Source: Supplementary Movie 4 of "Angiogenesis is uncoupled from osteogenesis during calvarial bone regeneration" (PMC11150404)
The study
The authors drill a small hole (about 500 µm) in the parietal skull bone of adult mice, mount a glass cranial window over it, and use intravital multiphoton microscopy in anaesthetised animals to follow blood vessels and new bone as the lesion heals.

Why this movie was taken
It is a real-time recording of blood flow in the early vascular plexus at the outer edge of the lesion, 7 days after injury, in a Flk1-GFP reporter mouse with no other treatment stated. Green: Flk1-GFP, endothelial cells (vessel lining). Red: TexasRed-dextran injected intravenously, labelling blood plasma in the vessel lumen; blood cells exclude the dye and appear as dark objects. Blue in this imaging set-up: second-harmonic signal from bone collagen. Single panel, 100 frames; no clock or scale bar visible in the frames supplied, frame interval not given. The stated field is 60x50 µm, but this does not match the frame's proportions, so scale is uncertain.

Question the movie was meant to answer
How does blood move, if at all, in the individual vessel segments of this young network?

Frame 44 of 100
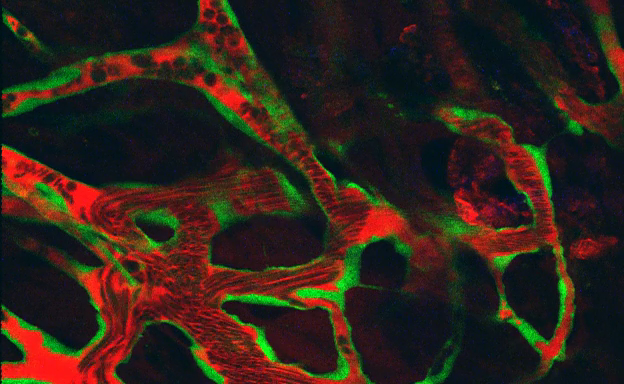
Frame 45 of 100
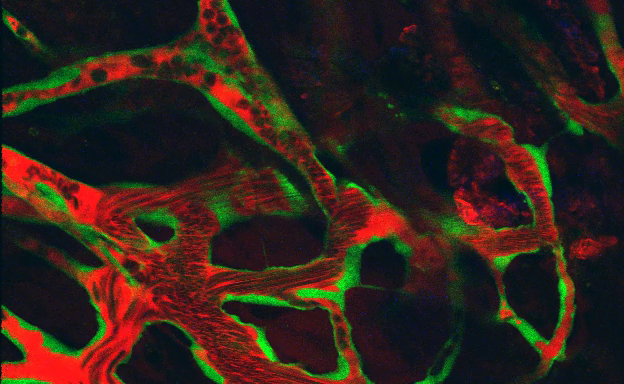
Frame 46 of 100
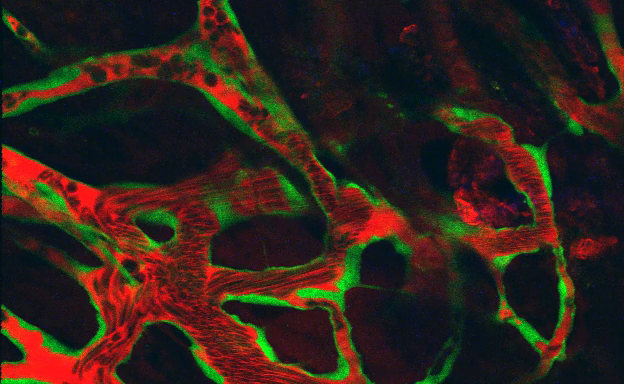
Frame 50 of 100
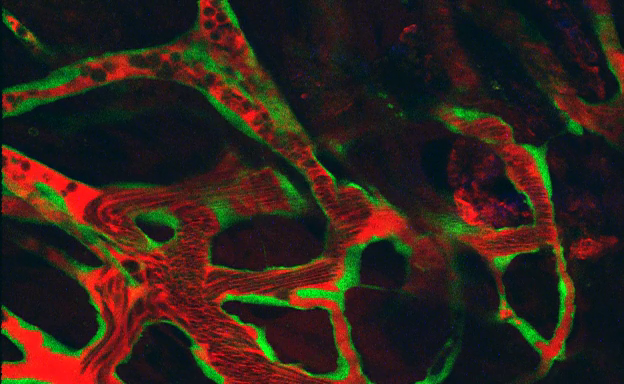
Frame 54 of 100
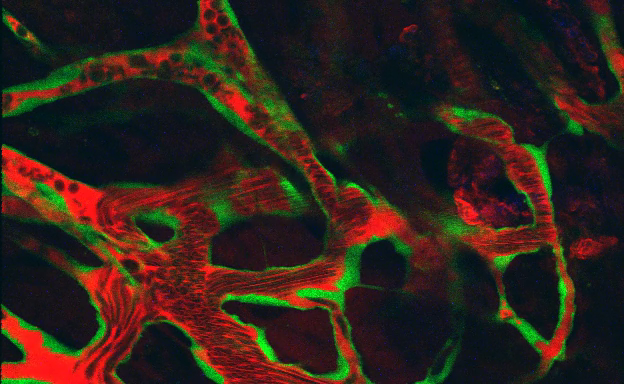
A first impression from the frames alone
The side vessel discharges a slug of cells just after the left arm speeds up. Seen: exchange in the left arm steps up by frame 44; the row of cells in the side vessel moves toward the confluence in frames 45 and 46, has largely gone by frame 49, and new cells arrive deeper in the vessel by frames 49-50. The earlier notes report from another recording that the two vessels meet at a node. Inference: they form one slow series route, and the row behaves like a plug that moves only above a pressure threshold, since cells had been advancing in the left arm for several frames before the row moved.

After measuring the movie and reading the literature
Brief through-flow in supposedly unperfused young bone vessels
In one recording of one mouse, two slow vessels at the edge of a healing skull hole, drawn as unperfused in the paper's flow map, showed one short bout of flow in which blood sped up in the first and a row of lingering blood cells in the second was then flushed out and replaced.

What cannot be tested comes first. There is one discharge, in one movie of one animal. There is no occlusion, no view of the joining node during the bout and no time base. Cause and mechanism are untested.

The event itself is real. In the side vessel a crowded row of blood cells moves into the confluence and is replaced from upstream by nearly cell-free plasma: brightness goes from 179 +/- 8 to 239 at frame 46. New cells follow from frames 47-49. The left arm, nearly stopped in frames 15-30, starts exchanging cells at 37, steps up at 43 and slows after about 65. Drift, bleaching and repeated frames are excluded. The fast confluence channel does not change.

A series route is the best reading for this event. Movie 3 is the same network (overlap correlation 0.977) and shows both vessels opening into one node. Left-arm cells move toward the node whenever trackable, and the side row moves from node to confluence. In Movie 3 the arm is nearly still and no discharge occurs (0 of 1).

The threshold idea is not supported. It assumed the row was still while the arm advanced, but the row was creeping at about 3 px per frame in frames 34-43 (60 of 60 shuffles beaten; 13 windows, uncorrected). Plain pushing of the node's plasma ahead of arm blood is simpler, and is an inference.

Several measurements go against a tight link. When the arm creeps at 3-4 px per frame in frames 2-18 and 72-98, the side row shows no drift above the null, so a non-linear response is not excluded. Side exchange does not rise with arm exchange in Movie 4, and in Movie 3 it rises after frame 40 while the arm does not. Movie 3's arm also lets single cells past. What started and stopped the bout is unknown; brightness at the arm's mouth does not follow the flow.

The paper says sprout cells are largely stationary and passively moved and that flow is heterogeneous. Fig. 3b draws these vessels as non-perfused. Nothing read describes the bout, though the supplements were searched by keyword only. The nearest paper opened, PMC3419171, reports low, variable and bidirectional flow in zebrafish segments before pruning; brief stalls are known in brain capillaries (PMC10495839). What remains new is a single described sequence in vessels mapped as unperfused: a new case of a known kind, of modest interest.

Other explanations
1. Plug with a pressure threshold (first reader): about 20%. For: no side drift above the null when the arm creeps slowly at other times. Against: the row creeps about 3 px/frame in frames 34-43, before the discharge, so its specific premise (row still while the arm advanced) fails; cells also slide separately past an immobile cell. Some non-linear response is not excluded.

2. Independent responses to a common pressure or respiration event: about 15%. For: a shared pulsation of about 2.27 frames in Movie 3; side exchange can change without the arm. Against: confluence exchange unchanged, no tissue shift, sequential replacement.

3. Stirring or suction from the fast confluence alone, as the paper's 'passively moved' implies: about 10% for this discharge, though likely the cause of the constant jitter near the mouth. Against: replacement plasma and cells enter from the upstream end.

4. Focus or display artefact: <2%. Red saturates in places, but cell positions do not depend on it.

Trigger unknown: a dark clump enters the arm from its mouth in frames 31-40, but mouth brightness does not follow flow (bright 44-57, dark 58-67 while flow continues, bright after 68 while flow slows), so unplugging is a lead only.

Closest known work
Nearest opened: PMC3419171 (passages). Zebrafish midbrain segments that will be pruned have low, variable and often bidirectional flow (bidirectional in 14/20). Same: unstable flow in redundant young segments. Left as new: one described sequence, arm speed-up then flushing of the next vessel, in mouse bone repair, in vessels mapped as non-perfused.

PMC11150404 (source, opened): same vessels, cells passively moved; no bout described in what was read.

PMC10495839 (opened, passages): spontaneous capillary stalls in mouse cortex, mostly <8 s. Same stop-and-go; differs in mature brain.

PMC6045577 (opened, passages): wounded cornea sprouting and pruning with flow direction; no intermittent bout in the passages.

PMC8517006 (opened, passages): tumour/skinfold flow patterns; no matching event in the passages.

PMC2033835, PMC1971840 (abstract openings only): fluctuating or intermittent flow in tumours. PMC9678361 (not opened): cranial defect vessels by multiphoton imaging.

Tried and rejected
Frame-pair 1D correlation of the side row was too jittery; replaced by sheared-kymograph drift with 60 frame shuffles, which recovers visible slow motion in the left arm and gives no result in the untrackable fast phase. First left-arm path missed the lumen, redrawn. Automatic rod-cell tracking hopped to another cell and ridge-following stuck on the immobile cell; not used. No clear oscillation period in Movie 4. Mouth unplugging as trigger not established. Not run in this revision: more shuffles with correction for the 13 windows, and the same drift test on Movie 3. Physical speeds not given because frame interval and scale are uncertain.

